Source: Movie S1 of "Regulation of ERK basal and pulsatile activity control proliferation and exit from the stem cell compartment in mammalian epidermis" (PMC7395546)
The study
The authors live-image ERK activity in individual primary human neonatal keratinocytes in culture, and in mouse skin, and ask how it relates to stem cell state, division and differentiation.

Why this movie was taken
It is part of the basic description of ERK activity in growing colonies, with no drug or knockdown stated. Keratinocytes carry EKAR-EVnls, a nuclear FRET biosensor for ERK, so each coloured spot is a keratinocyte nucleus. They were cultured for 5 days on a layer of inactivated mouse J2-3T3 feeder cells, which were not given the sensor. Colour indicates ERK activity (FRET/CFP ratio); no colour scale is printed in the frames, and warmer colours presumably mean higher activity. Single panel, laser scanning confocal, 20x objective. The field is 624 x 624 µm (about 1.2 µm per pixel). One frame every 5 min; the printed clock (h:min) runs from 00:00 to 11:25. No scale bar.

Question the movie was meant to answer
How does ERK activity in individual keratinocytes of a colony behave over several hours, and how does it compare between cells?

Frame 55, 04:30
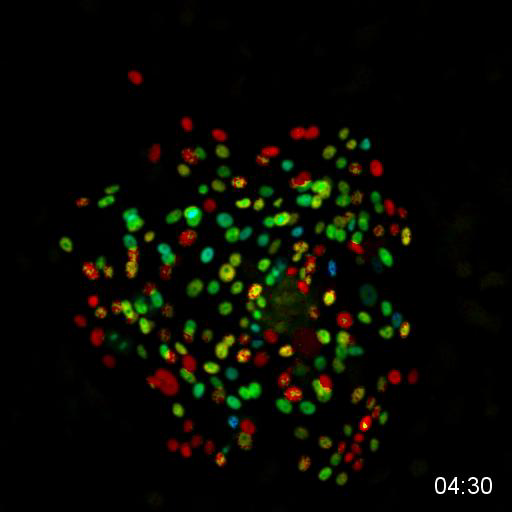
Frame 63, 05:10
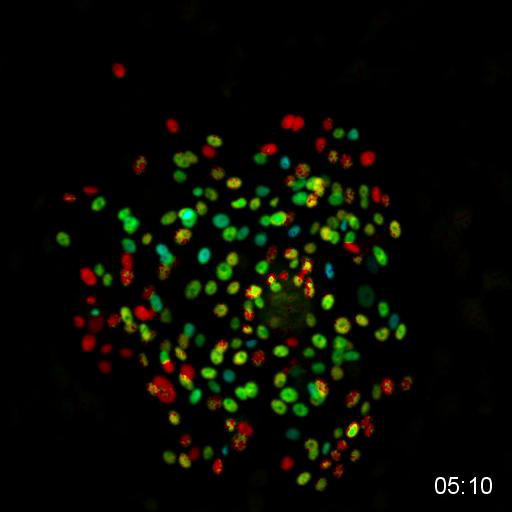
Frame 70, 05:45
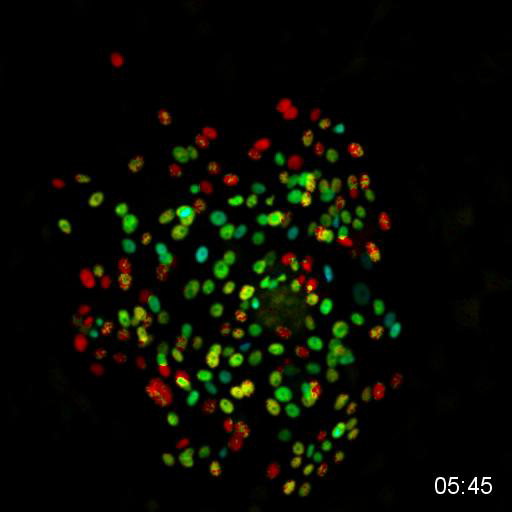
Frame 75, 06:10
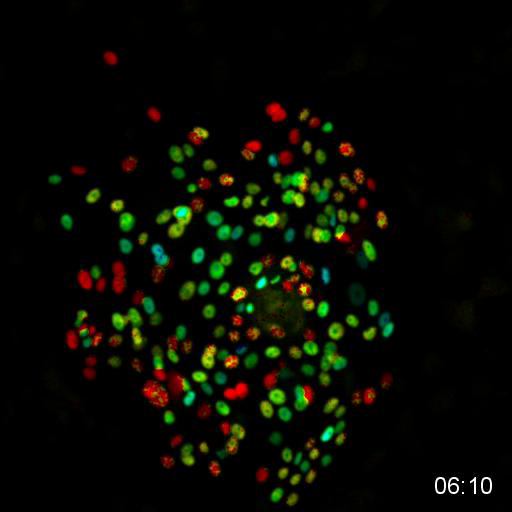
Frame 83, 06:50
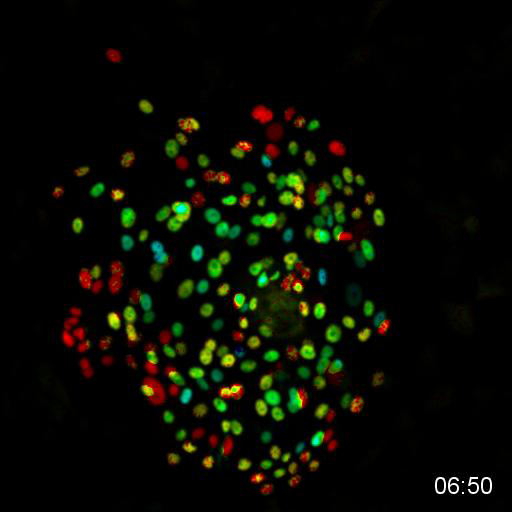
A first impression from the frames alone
Presumed sisters restart ERK at different times after the same division. Seen: after the low trough at daughter separation, one small nucleus often turns high 10 min or more before the other (05:05-05:20, 07:25, 09:05 versus 09:15-09:20, 10:00 versus 10:10). Other pairs, such as the one beside the touching upper-rim nuclei, are both high by 11:05. Inference: sisters share age, medium and location, so unequal restart points to unequal inheritance of receptors or regulators, or unequal contact and respreading. It could be the earliest visible difference between daughters with different fates, but fate is not shown.

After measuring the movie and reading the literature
Sister cells switch ERK back on unevenly
In one human skin-cell colony, the daughters of 27 divisions switched their ERK sensor signal back on about half an hour after the last metaphase frame, and in 14 of the 27 pairs one daughter was 10 minutes or more ahead, but sisters differed about as much as randomly paired newborn cells.

What could not be tested comes first. Nothing here separates ERK from Cdk1 at mitosis, no fate marker is shown, and neither other movie can repeat the measurement. All counts are from one colony.

A dividing keratinocyte shows a clear colour sequence. The rounded mother is large, dim and red. She becomes dim teal, two small teal nuclei separate, and each turns red, usually abruptly. The first reader saw that the two daughters often do not switch together. That is correct: the named pairs are there, at about the stated times.

I searched the movie for the sequence, checked candidates by eye and tracked 27 sister pairs. Nine switched in the same frame, four were one frame apart, and 14 of 27 were 10 min or more apart. Without four ambiguous pairs it is 11 of 23. Sisters are imaged in the same frame, and isolated pairs with 10-15 min lags survive changes of cut-off and patch size.

The interpretation does not pass its own test. Shuffling daughters among mothers gives a mean lag of 8.6 min against 7.6 min for true sisters, n=23, p=0.19. Some numbers lean the other way: in the 19 least crowded pairs, 53% are 10 min or more apart against 42% when shuffled. Error in the mother's anchor frame also widens the shuffled lags, so a modest asymmetry could be hidden. The earlier sister is not the outer one (8 of 18) or the brighter one (9 of 18), and the later sister does not stay lower (12 pairs, p=0.41). So there is no evidence for unequal inheritance, but a weak effect is not excluded.

What remains is a restart about 30 min after the last metaphase frame, with sister timings close to random pairing. Interphase cells that had just fallen waited more variably (34 falls, a check, rough control). Pairs near the centre tended to restart later (rho -0.54, p=0.008, n=23, but p=0.08 for n=19); this was one of several covariates, a lead only.

Cdk1 is known to influence ERK reporters, so 'ERK restart' is an inference.

The source paper's Figs 1, 2 and S1 and its searched text pool pulses and count divisions without aligning traces to mitosis. The nearest published result is Wilcockson et al.: mitotic erasure, reactivation in 5-45 min, sisters that differ, slower away from the margin in fish embryos. What is new is the cell type and the shuffled-pair comparison.

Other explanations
1. Unequal inheritance of receptors or regulators, an early sign of different fates. For: 14 of 27 pairs at 10 min or more; slight excess in cleaner subsets (0.48 vs 0.43, 0.53 vs 0.42). Against: mean lags do not exceed the null, and later high state does not differ in 12 pairs. Receptors, regulators and fate are not imaged. About 10%.
2. Unequal contact, respreading or outward position. For: centre pairs restart later (rho -0.54, p=0.008, n=23; weaker in the other sets). Against: the outer sister leads in only 8 of 18. Contact and outlines are not visible, so contact itself is untested. About 10%.
3. Sensor artefact. EKAREV-type sensors may respond to Cdk1, so the red mother may be Cdk1 rather than ERK, and fall and restart may partly reflect Cdk1 loss, phosphatases and nuclear re-import. For: all mothers counted were red while rounded, but my screen required this, so it is not independent evidence; PMC7615346 notes Cdk1 influence on ERK reporters. Against as the cause of lags: the earlier sister is brighter in only 9 of 18, and late sisters are compact nuclei while still teal. About 10% for the lags; more likely for the mother phase.
4. Sampling, threshold, focus or mistracking. May explain the 4 one-frame lags and some long ones in crowded spots (pair from f27, pair at f69). Does not explain isolated pairs with 10-15 min lags (f57/59, f89/91, f110/113). About 5%.

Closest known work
Nearest: PMC7615346 (opened), Wilcockson et al. 2023, 'mitotic erasure'. Same: ERK is off around mitosis; daughters reactivate with variable kinetics (5-45 min); sisters often differ, read there as partly cell-autonomous; slower away from the margin. Differs: zebrafish and Drosophila embryos, translocation reporter, FGF gradient; sisters there are positively correlated. Left as new: the same pattern of unequal sister restart in one human keratinocyte colony (27 pairs), and the comparison with randomly re-paired daughters, which I did not find in the passages read.
PMC7395546 (opened), the source: pulses in these cells, no mitotic alignment found.
PMC9613772 (opened): ERK/Akt and division in MCF10A; cites sister cells and S-phase timing; no minute-scale restart in the passages read.
PMC4337632 (opened): ERK in mouse skin and G2/M; no sister timing in the passages read.
PMC11178505 (abstract only): unequal inheritance of ERK-pathway activity in blood stem cell division; supports the idea elsewhere, not here.

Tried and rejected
- A first test suggested sisters were more alike than chance (p=0.039 for 27 pairs, 0.016 for 22; ICC 0.29-0.40). One mother's anchor frame was wrong (pair at f55; 57 used instead of about 53). Corrected, p is 0.15-0.3 at most settings (up to 0.56 in the n=19 subset), so neither similarity nor excess difference is claimed. ICC was not recomputed.
- Outer-sister-first (8 of 18) and brighter-sister-first (9 of 18): no.
- Late sister stays lower afterwards: no (12 pairs, p=0.41).
- Sister lag against radius: no clear link (rho 0.25-0.28, p 0.16-0.27, a check, before the anchor fix).
- Same-frame interphase neighbours as a control: only 3 pairs, not usable. The random interphase comparison (mean lag 39 min, waits capped at 20 frames) includes differentiated low cells and is only a rough contrast.
- Several divisions dropped because one daughter was hidden.
- Red saturates in the display, so amplitudes were not compared.

